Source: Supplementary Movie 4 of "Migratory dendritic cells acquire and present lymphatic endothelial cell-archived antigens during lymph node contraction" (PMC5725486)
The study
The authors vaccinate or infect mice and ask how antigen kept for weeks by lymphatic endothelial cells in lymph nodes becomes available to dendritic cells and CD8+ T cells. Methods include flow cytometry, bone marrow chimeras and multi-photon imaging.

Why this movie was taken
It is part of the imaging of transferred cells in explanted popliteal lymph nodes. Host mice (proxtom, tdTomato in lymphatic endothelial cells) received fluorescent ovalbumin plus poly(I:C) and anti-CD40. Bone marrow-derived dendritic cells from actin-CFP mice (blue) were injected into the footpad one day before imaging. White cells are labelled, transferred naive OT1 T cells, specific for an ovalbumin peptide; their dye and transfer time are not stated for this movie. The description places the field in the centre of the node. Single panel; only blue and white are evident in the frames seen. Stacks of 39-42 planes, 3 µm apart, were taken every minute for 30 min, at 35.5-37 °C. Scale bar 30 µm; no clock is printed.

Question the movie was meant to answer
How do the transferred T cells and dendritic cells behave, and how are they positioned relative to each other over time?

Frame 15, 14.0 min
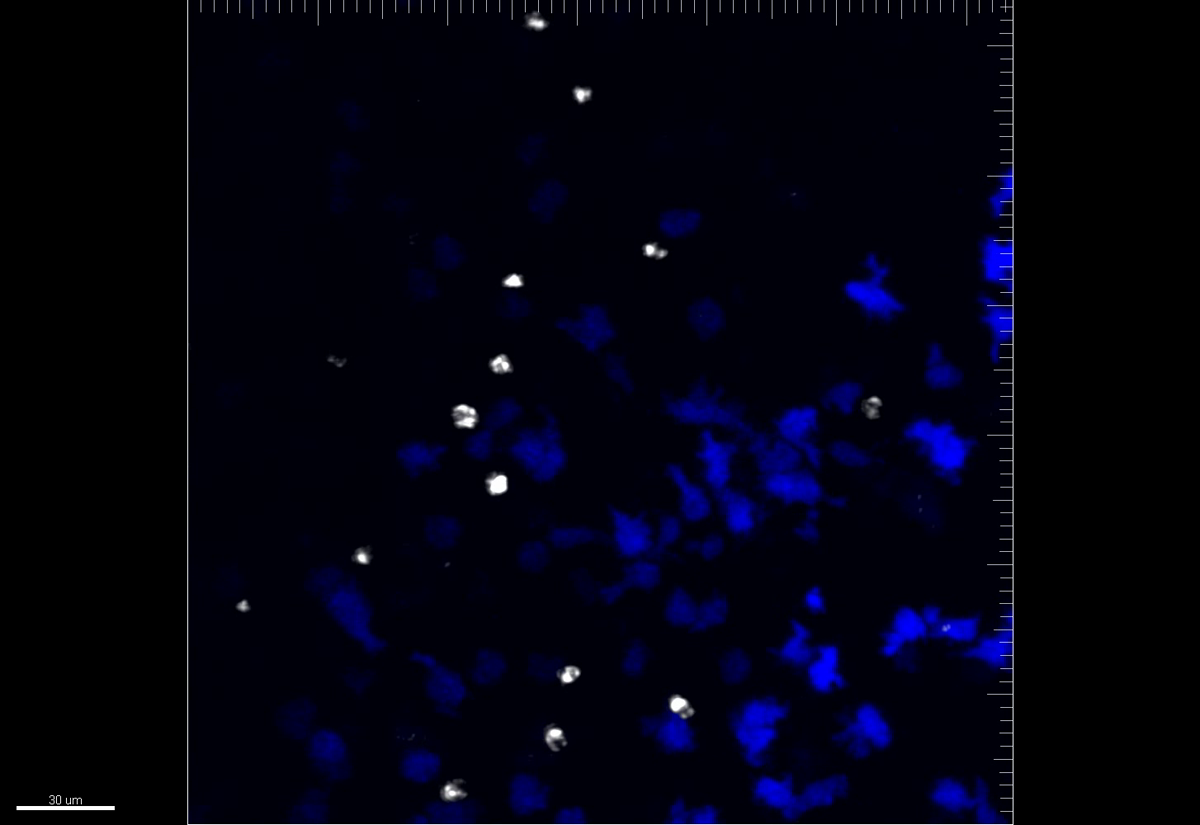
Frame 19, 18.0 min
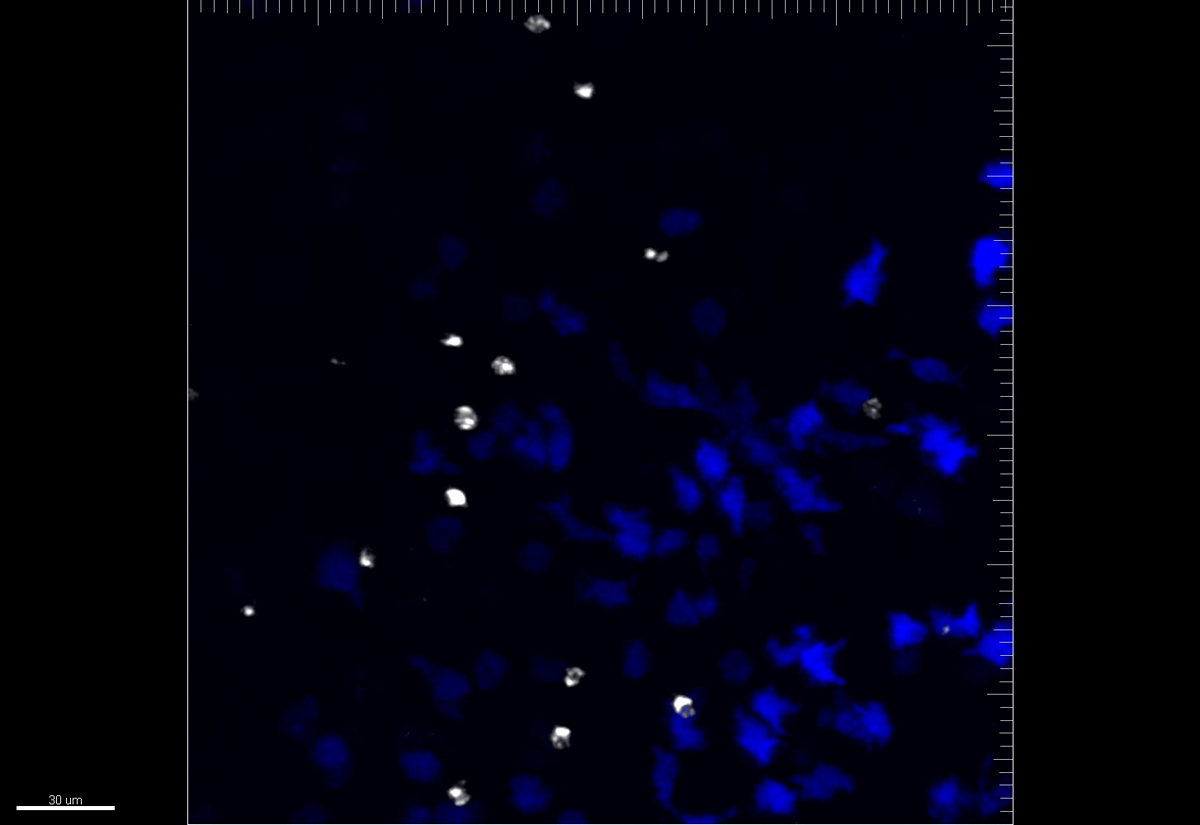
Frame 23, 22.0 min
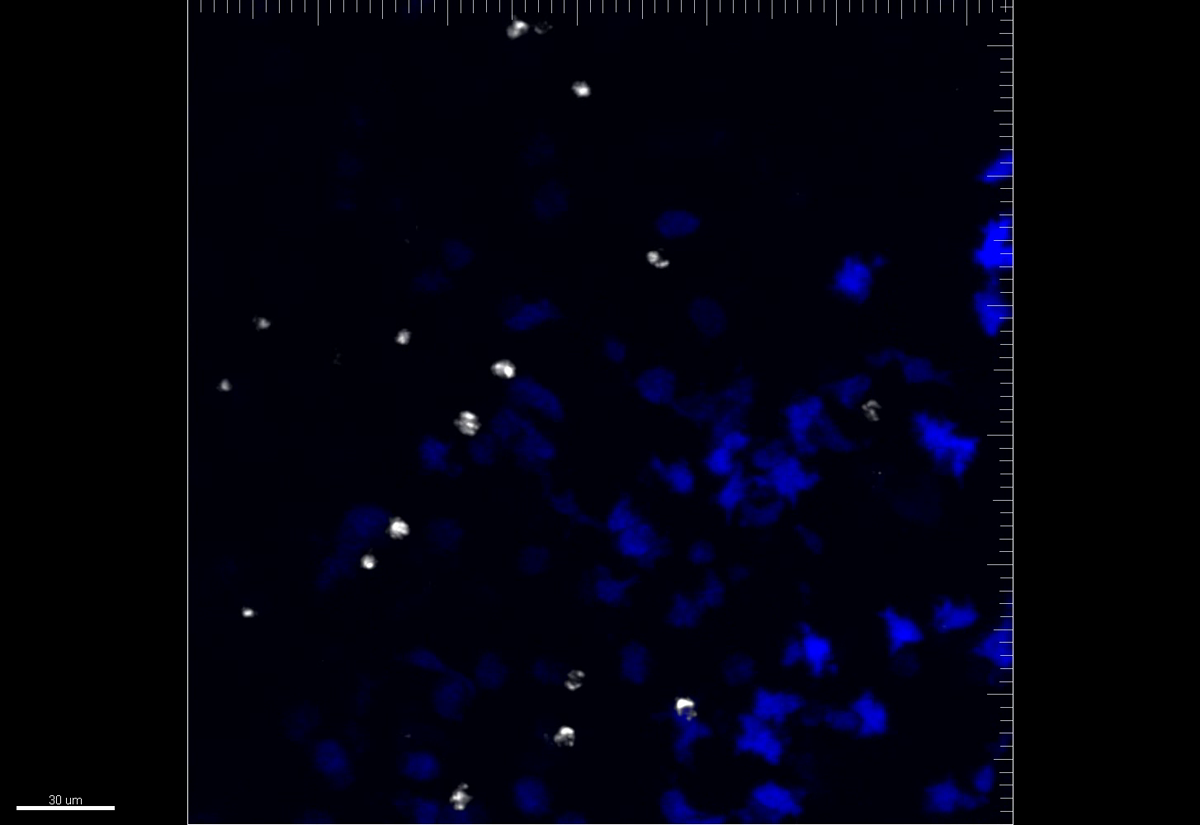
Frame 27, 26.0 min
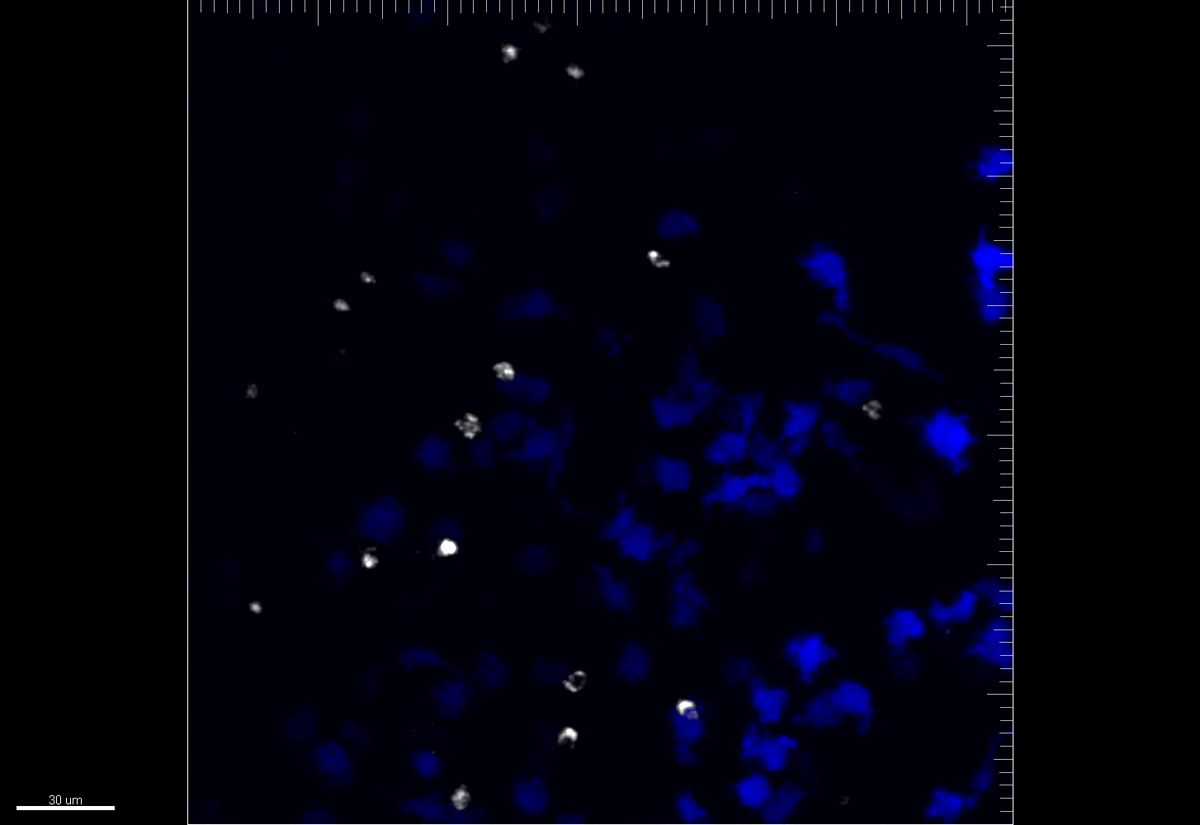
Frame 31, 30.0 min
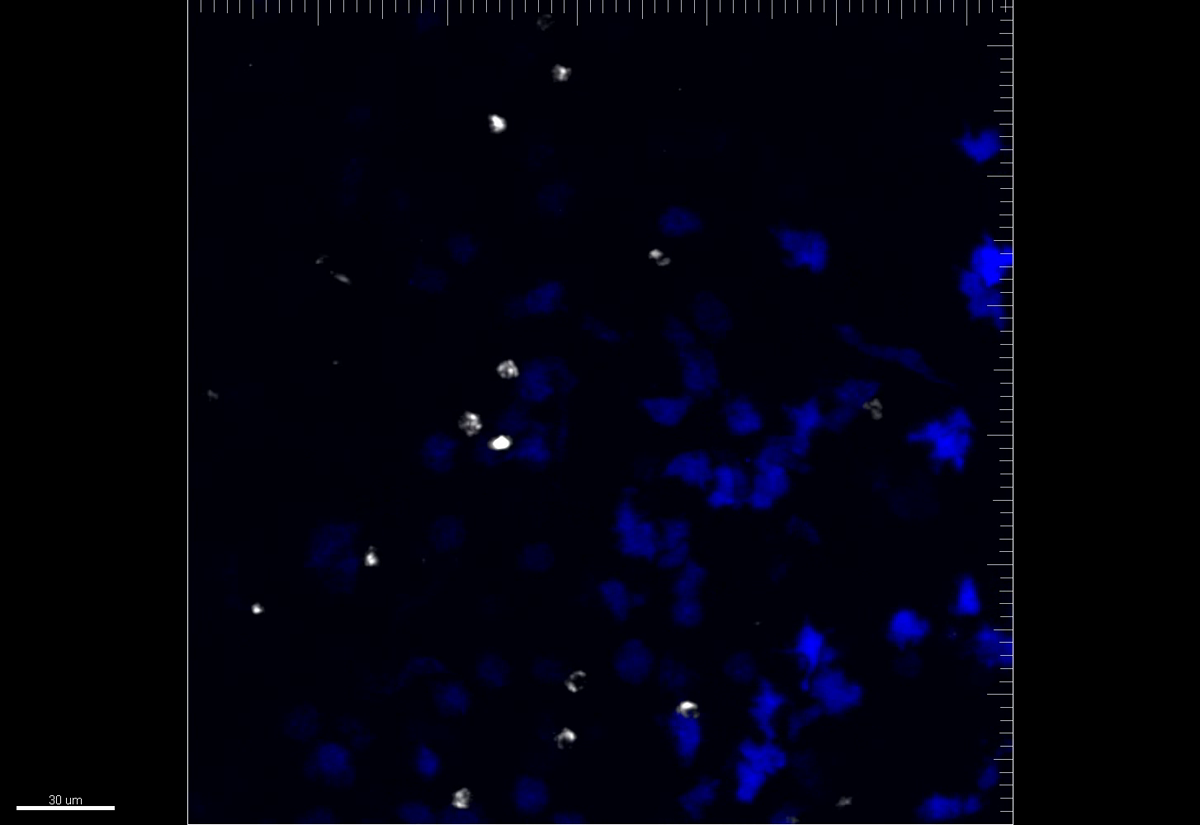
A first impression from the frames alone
The best candidate T cell–DC pair develops a hollow T cell signal with CFP apparently inside the hollow. Seen: this OT1 cell starts as a bright two-lobed body. From about 14 min one lobe dims, and by 17–18 min the dye forms a cap or crescent around a dark core. CFP signal is visible in that core in several later frames (about 18–24 min) while the DC remains attached. Inference: the DC may be pushing into or wrapping the T cell, the T cell may be partly engulfed, or the dye may have been polarised or lost from one half. This matters because the notes use this pair as the best case for stable adhesion; a dying or engulfed T cell would also stay put for 30 min. In a projection, a DC above or below a dimming T cell would give the same overlap.

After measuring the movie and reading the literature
Some fading T cells hollow without dendritic-cell contact
A T cell touching a dendritic cell fades from a bright blob to a dim crescent with dendritic-cell colour in the gap, but three of ten other tracked T cells changed shape similarly with no bright dendritic cell beside them, and a flattened movie cannot show whether one cell lies inside, above or below the other.

The deciding test, plane-by-plane sections through the pair, cannot be run: the file is a flattened projection. Whether the dendritic cell (DC) is inside, above or below the T cell therefore stays open.

The observation is real. The T cell starts as a clipped, two-lobed body and ends as a dim crescent. Its lobe fades from about 10 min, earlier than the reader said. In windows that follow the cell, CFP in the gap steps up between 16 and 18 min (about 16 to 61 grey levels) and stays raised. T cell pixels with no DC beside them give 2-12.

Is the DC needed? Not for the shape change. All 11 of 11 tracked T cells dim, the pair within their range. Four of 10 others hollow or form a crescent; three of those (A, B, F) have no bright DC beside them, while the fourth, G, starts next to one. The remaining 6 of 10 dim without clear shape change, so hollowing is not general. The five that changed, the pair included, are the five that lost most signal. I infer that signal loss exposes an uneven dye pattern which clipping hid, and that the CFP overlap is a separate shift in position.

Several measurements weaken that reading. One motile T cell dims like the pair (0.64 and 0.66), but another shows no dimming over the first 11 min (1.08) while the pair falls to 0.60, so plain bleaching is not established. Two of the four most dimmed cells are those closest to bright DC signal, though across 11 cells the link is not significant (rho -0.41, p 0.21). In tissue-fixed windows, dye loss and DC arrival coincide from 8-10 min in 3 of 4, so I no longer claim that the DC arrives only afterwards. The CFP rise reflects real relative movement rather than unmasking alone. The pair moved up to 3.8 um against its neighbours; B moved 6.4 um with no bright DC.

Seen: dimming, crescent, CFP overlap. Untested: cell death, dye leak, bleaching, depth, and any force from the DC. Unmixing by channel arithmetic may add contrast.

The paper says only that OT1 cells interact with DCs; no figure or supplement that I viewed shows this experiment. DC uptake of apoptotic T cells is already known in culture. Nothing new is established: the apparent engulfment is most likely a projection effect in a fading cell, and this pair alone is weak evidence for either engulfment or stable adhesion.

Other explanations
1. T cell damage or death with dye loss, whatever the DC does: about 35%, overlapping with the best explanation because it is one possible cause of the signal loss. For: the shape change goes with the largest loss; many cells are lobed and move little. Against: arrested or resting cells also stay put; no death marker, so untested.
2. DC pressing into, wrapping or partly engulfing the T cell: about 10%. For: CFP step at 16-18 min; DC signal replaces T cell signal in fixed tissue windows; the pair moves up to 3.8 um relative to its neighbours; dye and CFP anticorrelate at -0.41 to -0.45, though unmixing or compression can do this. Against: shape change in A, B and F without a bright DC; B moves further (6.4 um); no closed CFP cup seen. Cannot be tested without z.
3. Channel subtraction carving the hole: about 10% as a contributor. For: unmixing by channel arithmetic. Against: hollows where CFP is faint; a white speck on a DC adds normally.
4. T cell polarisation towards the DC: under 5%; the bright cap faces away from the DC.

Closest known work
Nearest, opened: PMC3499560, DCs phagocytose apoptotic CD4 T cells in vitro. Same: DC and T cell corpse. Differs: pre-killed cells in culture. What would be new is uptake of an OT1 cell in a node, and that is not shown here.
PMC5404712 (opened): extensive OT-II T cell-DC contact surfaces in 3D electron microscopy; cites T cell pseudopodia deep into DCs. Differs: fixed cultures.
PMC7057271 (opened): hepatocytes engulf live CD4, not CD8, T cells; cites CD8 T cell suicidal emperipolesis. Different host cell.
PMC7997974 (opened): photobleaching and photodamage in multiphoton lymph node imaging. PMC4431811 (opened): T cell dyes affect motility and can be phototoxic. Both bear on the ordinary cause; neither, in passages read, describes hollow T cells.
PMC6682365 and PMC2700268: search openings only. PMC5725486 (opened): the source. Passages, not whole papers, were read.

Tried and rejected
My first version said that T cells hollow out everywhere and that the lobe dims before the DC arrives. The counts (4 of 10 others) and the fixed-window test forced both to be narrowed. It also used only the motile cell that agreed with bleaching; the other (1.08) did not. A hole-depth index failed on ring-shaped cell A. The core/rim score depends on method: F and G were flagged in a check but only weakly; A and B agree in both. Pure unmasking of constant CFP was rejected. First crop missed the pair. Tracks H and I are unreliable because motile cells pass.

